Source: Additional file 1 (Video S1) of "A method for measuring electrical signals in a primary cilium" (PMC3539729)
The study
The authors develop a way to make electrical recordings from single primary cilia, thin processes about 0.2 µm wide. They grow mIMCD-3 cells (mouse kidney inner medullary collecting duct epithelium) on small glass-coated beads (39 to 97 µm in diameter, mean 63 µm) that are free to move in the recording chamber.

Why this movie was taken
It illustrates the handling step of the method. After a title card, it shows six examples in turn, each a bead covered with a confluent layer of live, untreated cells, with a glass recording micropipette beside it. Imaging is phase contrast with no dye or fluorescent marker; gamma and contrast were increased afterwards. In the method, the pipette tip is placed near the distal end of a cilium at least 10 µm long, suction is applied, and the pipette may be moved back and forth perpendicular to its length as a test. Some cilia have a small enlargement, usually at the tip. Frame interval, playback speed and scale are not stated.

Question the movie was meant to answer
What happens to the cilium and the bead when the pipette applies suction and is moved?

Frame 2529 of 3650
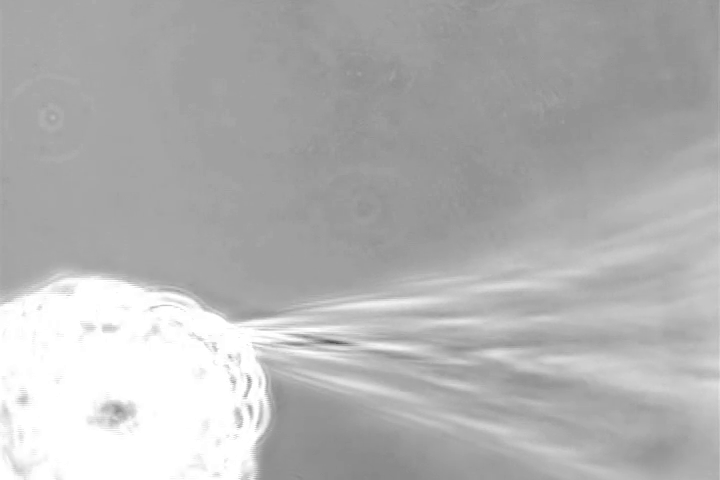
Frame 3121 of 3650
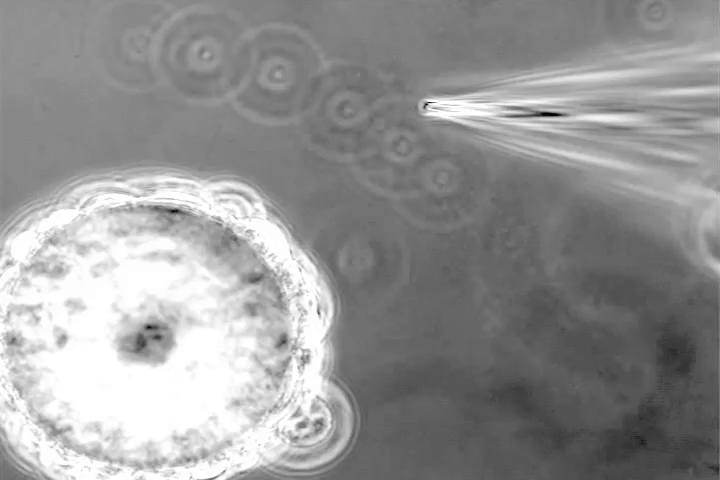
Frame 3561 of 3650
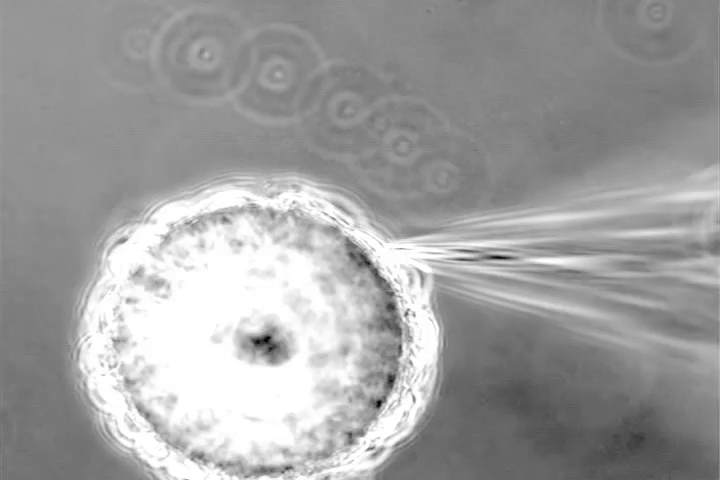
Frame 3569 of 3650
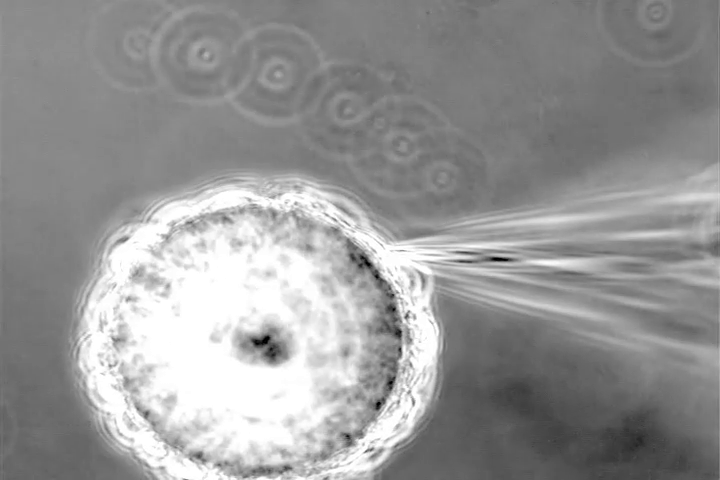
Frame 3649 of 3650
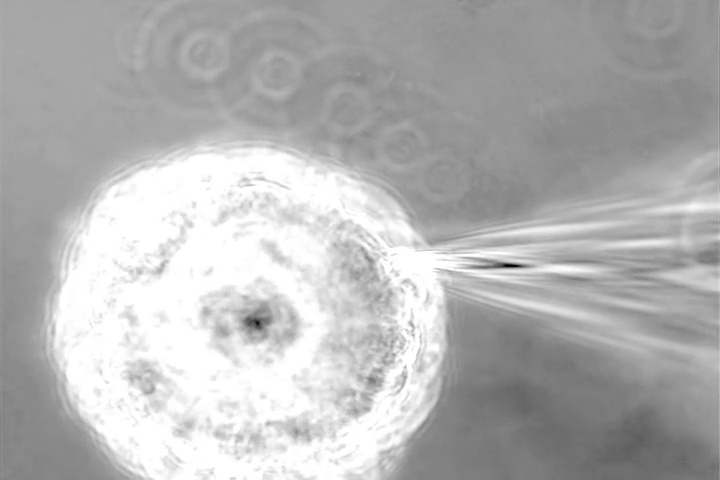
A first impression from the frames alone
The towed bead turns about the optical axis, which points to a point tether rather than suction flow. Seen: from 3336 to 3440 the bead shifts toward the tip and the rounded lower-shoulder cell moves clockwise around the rim by roughly 10 degrees, while the tip stays at about the same angle relative to the bead centre. By 3544-3561 the tip's angle around the bead has fallen from about 60 to 35-40 degrees above horizontal, and the rounded cell has left view where continued clockwise turning would carry it. Inference: flow into a small mouth should mainly draw a near-spherical bead along the line of centres, and rolling on the floor turns it about a horizontal axis. Turning about the optical axis needs an off-centre tangential force, as a cilium pulling at one rim cell would give. The earlier notes mention the roll but do not use it to separate tether from flow. It cannot say whether the tether is the intact cilium or drawn-out membrane. The angles are rough estimates from sheets.

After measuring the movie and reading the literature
Captured cilium acts as tow rope turning bead
When a pipette draws in one cilium and is moved sideways, four of six cell-covered beads turn clearly in the image plane (34 degrees in the sixth), and in all five beads that could be measured the cilium's base ends up facing the pipette mouth, as expected if the cilium is pulling; the paper already says captured cilia sometimes rotate the bead.

What is missing comes first: the movie has no bead under suction without a captured cilium, so the tether reading rests on geometry and on comparing six beads.

In every one of the six examples a thin thread runs from the rim to the pipette mouth before the bead is towed. None of the six beads turns by more than about 0.2 degrees during the distant approach. Once the thread is caught and the pipette shifts sideways, four of six turn clearly in that sense: 9, 9, 17 and 34 degrees in beads 1, 3, 4 and 6. Bead 2 turns a degree or so and returns, then about 5 degrees at final capture; bead 5 hardly turns. For bead 6, rim tracking checked on synthetic turns agrees with direct rim matching: 29.8 and 30.0 degrees over 3431-3550. The first reader's observation therefore holds, though the turn by 3440 was nearer 4-8 degrees than 10, and some roll, tilt or focus change is mixed in.

Two tests favour a tether. Carrying the cilium's base along with the measured bead motion, the base ends within 3 degrees of the mouth in five of five measurable beads; only beads 4 and 6 begin about 15 degrees apart and so test it strongly, and bead 5 could not be tracked. Turning is one-way in four of six beads, as with a thread that can go slack. Against this, bead 2's small turn is reversible, bead 5 shows almost none, and bead 6's direction of travel fits the base-to-tip line better than the centre-to-mouth line only early on; later it fits neither.

The first reader's reasoning, that turning itself points away from flow, is too strong, because the authors turned beads with positive pressure. Direct contact at the mouth may take over in bead 6 after about 3508. Tension was not measured, and intact cilium cannot be told from drawn membrane.

The finding is already in the source: a captured cilium 'moved with the tip of the pipette, sometimes rotating the bead in the process (Additional file 1)'. All three figures were viewed and I found no angle or tracking in them or in the passages read. What remains is a quantified confirmation of low novelty.

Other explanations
1. Suction flow alone (about 7%). For: the paper rotated beads with positive pressure, so the first reader's premise that flow cannot turn a bead is too strong; no uncaptured control. Against: no movement at 3256-3326 with the thread in the mouth; base meets mouth in 5 of 5; beads 4 and 6 close 14-16 deg.
2. Drag by the moving pipette (about 4%). For: turning follows the sense of pipette motion; bead 2 is reversible. Against: 6 of 6 unmoved by the far approach (but at large gaps, so a weak control); 4 of 6 not reversible.
3. Direct contact or adhesion at the mouth (about 9% as main cause; probably contributes in bead 6 after about 3508). For: the mouth is then at the rim. Against: bead 6 had turned about 20 deg by 3501 with the tip visibly off the cells.
4. Rolling only: rejected for bead 6 by coherent rim rotation; rolling in addition is likely.
5. Intact cilium or drawn-out membrane: cannot tell.

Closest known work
PMC3539729 (opened): nearest; same movie, same rotation, same use as proof of capture. Left as new: only the angles, the base-to-mouth convergence and the one-way response counts. PMC6422334 (opened, keyword passages): same method with free beads; rotation not mentioned in those passages. PMC7105448 and PMC3555858 (not opened, search openings only): trapped or flow-bent cilia and motion at the base; no bead towing described there.

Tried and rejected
A bright-mask ellipse fit failed when bead and pipette merged. The first all-clip run returned nothing and was rerun in parts. Tip starting points were wrong: about 14 px in a check, and in checks by about 70 px (bead 1), 33 (bead 4) and 84 (bead 5), so tip azimuths and gaps printed there are not used; a check re-anchored the mouth on visible images. Bead 5's tip still drifts and its convergence is not scored. Bead 6's tip drifts about 4 px by 3550. Bead 1's final mark is 12 px and bead 4's 25 px from the base. Poorly fitted frames left out: bead 1 after about 764, bead 3 at 1821 and after 1877, bead 4 after 2437, bead 6 after 3557. Interior tracking was saturated in beads 3 and 4 and gives no roll angle.

